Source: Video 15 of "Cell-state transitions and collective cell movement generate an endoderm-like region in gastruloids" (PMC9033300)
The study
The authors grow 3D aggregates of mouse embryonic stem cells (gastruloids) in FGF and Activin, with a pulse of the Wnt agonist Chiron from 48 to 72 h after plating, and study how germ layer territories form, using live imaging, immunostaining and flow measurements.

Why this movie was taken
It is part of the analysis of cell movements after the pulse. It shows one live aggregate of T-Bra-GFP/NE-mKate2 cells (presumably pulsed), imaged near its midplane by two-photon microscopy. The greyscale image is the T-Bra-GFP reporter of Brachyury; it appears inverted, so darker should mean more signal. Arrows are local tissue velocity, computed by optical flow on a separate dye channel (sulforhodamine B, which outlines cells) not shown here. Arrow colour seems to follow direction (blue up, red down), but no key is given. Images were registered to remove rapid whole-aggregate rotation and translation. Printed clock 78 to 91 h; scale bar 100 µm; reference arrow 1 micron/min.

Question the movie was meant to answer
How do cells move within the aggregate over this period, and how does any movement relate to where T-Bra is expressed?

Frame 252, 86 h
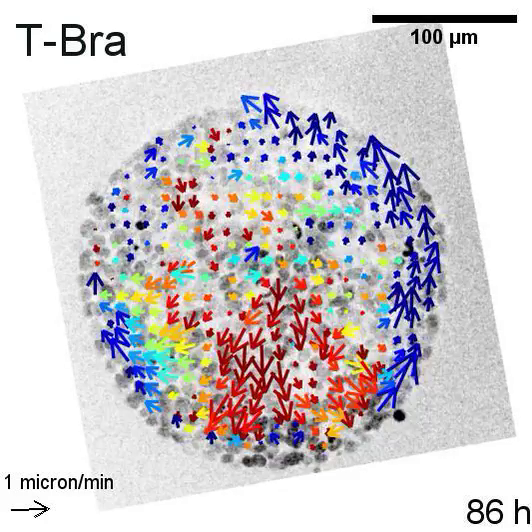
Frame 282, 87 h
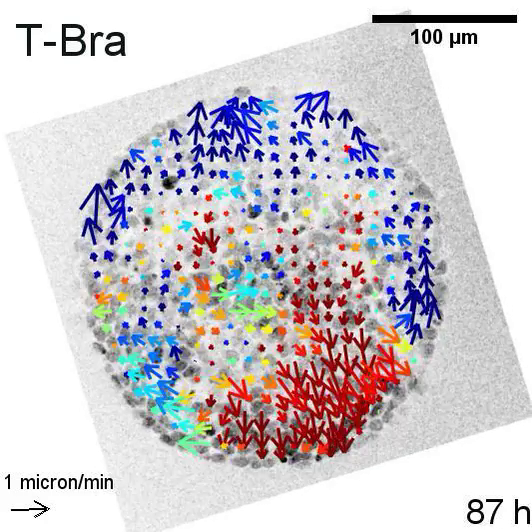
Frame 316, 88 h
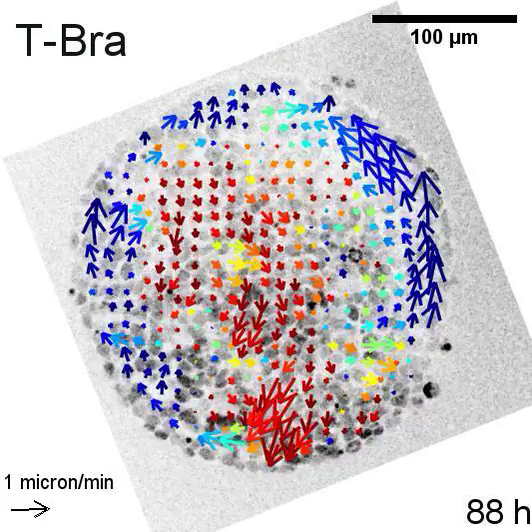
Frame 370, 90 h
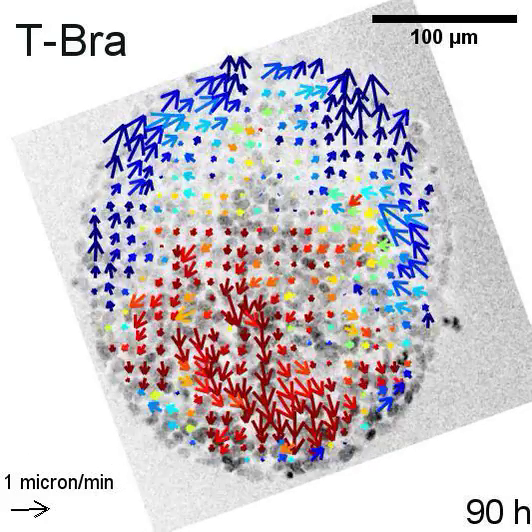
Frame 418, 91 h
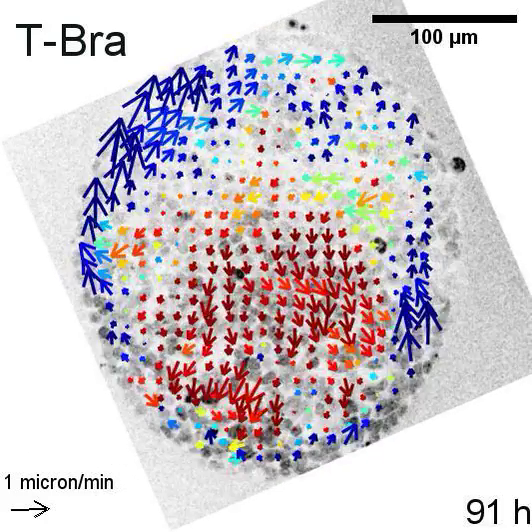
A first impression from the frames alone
The T-Bra gradient sharpens while the flow should be overturning the tissue. Frames show rim ascent and core descent often near 1 µm/min from 86 to 91 h. Taken at face value, a cell would move about 60 µm per hour, so core cells could cross the lower half, and rim cells climb a flank, within a few hours. Passive recirculation on that scale should carry strong cells up the rim and weak cells down the core, blurring the pattern. The frames instead show the top staying weak and the lower rim staying strong. Inference: either cells change T-Bra level according to position (down on the rim or at the top, maintained at the bottom), or strong cells resist the flow and are retained, or the arrows overstate net cell displacement. The pole would then be a steady state that cells pass through, not a fixed group of cells.

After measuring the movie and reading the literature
Brachyury gradient sharpens; net flow slower than drawn
In one mouse gastruloid the Brachyury reporter faded at one end and persisted at the other over about six hours, while sustained tissue movement was several-fold slower than the longest drawn arrows imply, so the tissue shifted by a fraction of its size rather than being overturned; why the reporter faded is untested.

The reader saw a paradox: T-Bra becomes more concentrated at the bottom pole while streams near 1 um/min should stir the tissue. Two decisive tests could not be made: following cells in 3D, and marking pole cells. A third, fading rates of single nuclei, was run and did not decide.

The paper's Video 12 is the same aggregate without arrows. In this one aggregate the sharpening is real: from about 86 to 92 h nuclear T-Bra halves in the top fifth (42 to 21) and barely changes in the bottom fifth (86 to 82); the contrast then slips back slightly by frame 225.

Sustained stirring is much weaker than it looks. Flow from cell outlines and from T-Bra nuclei agrees in direction, confirming rim ascent and core descent, but its median speed is 0.1 and its 99th percentile about 0.3 um/min, with a method that recovers shifts equivalent to 1 um/min. Kymographs show nothing along the 1 um/min line, and 0 of 137 linked nuclei exceed 0.31 um/min, though that linking leaned on the measured flow. Brief bursts remain possible, and the direct arrow-by-arrow comparison was poor: measured speed did not follow arrow length, and only 68 % of blue arrows agreed in direction. Over 5.8 h tissue moves some 18 to 48 um in an aggregate about 300 um tall. So net motion is well below arrow speed, the reader's third option; why is unknown.

A smaller puzzle survives. Carrying the 86 h image along the measured flow predicts a bottom/top ratio of 1.5; the real ratio is 4.5, and the frozen image resembles the end better (0.60 against 0.41). In the upper rim the signal falls about 0.16 per hour following the tissue, so I infer reporter loss there. Position, cell history, depth effects and out-of-plane exchange are not separated. At the lower pole integrated paths leave the aggregate, so neither maintenance nor retention is shown, and lower-core nuclei are no better maintained than upper-core ones.

Generality is not supported. In the only other aggregate measured (Video 14) both ends fade by more than half from 90 to 95 h, and the paper's mean T-Bra polarization over 11 aggregates peaks near 83-84 h.

The paper already reports recirculation and polarization, draws T-Bra-positive cells becoming negative, and leaves the balance of advection and differentiation open. T/Bra localising after a Wnt pulse is known (PMC5702072). A paper on Marangoni-like flows, seen only in a reference list, may cover the rest. What remains is a caution about arrow speed and a modest advection test on one aggregate.

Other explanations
1. Arrows overstate net displacement (reader's third option). For: channel agreement and recovered shifts, kymographs (26), 0 of 137 tracks above 0.31 um/min (35). Against or weak: direct arrow comparison shows no length-speed relation (31); averaging could hide bursts. About 85 % for sustained motion; it removes most of the paradox. Cause (legend scale, noise in frame-pair flow, registration) untested.
2. Pole kept by position while cells pass through. For: +0.07 per h on the bottom rim, where the flow is least reliable (33). Against: lower-core nuclei -0.18 per h, unresolved; Video 14 pole fades in 5 h (35). About 10 %.
3. Strong cells retained or sorted. Retention test does not discriminate: 100 % stay in the bottom third at measured speed, 96 % at 3.5-fold (33). About 30 % as contributor.
4. Fading set by cell history, not position. Not separable here. About 40 % as component.
5. Imaging: bleaching, tilt, depth loss, exchange out of the plane. A steady bottom argues against uniform bleaching only. About 25 % as substantial contributor.

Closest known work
Nearest opened: PMC9033300 (the source): same flow, T-Bra polarization, cartoon of T-Bra loss. Left as new: the measured net displacement and the advection comparison, one aggregate.
PMC5702072 (opened, passages): T/Bra localises to one end after a Chi pulse without localised signals; no flow or advection test in the passages read.
PMC13752376 (opened, passages): tissue flows in elongating gastruloid streams; different stage and question. Its reference list names Gsell, Tlili, Merkel and Lenne, 'Marangoni-like tissue flows enhance symmetry breaking of embryonic organoids'; not found in PMC, not opened, probably closest of all. Novelty could shrink to nothing against it.
PMC11607688 (abstract only): patterning before the Wnt pulse.

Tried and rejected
Aligning Video 15 to Video 12 under the arrows failed at most frames (27, 29, 31); the first arrow regression used a wrong offset and also showed no length-speed relation (26), discarded. Alignment with rotation returned no output (30). Single-nucleus fading rates: inconclusive everywhere (35). Pole retention: non-discriminating (33). Bottom-rim maintenance rate: not used, paths cross the edge (33).

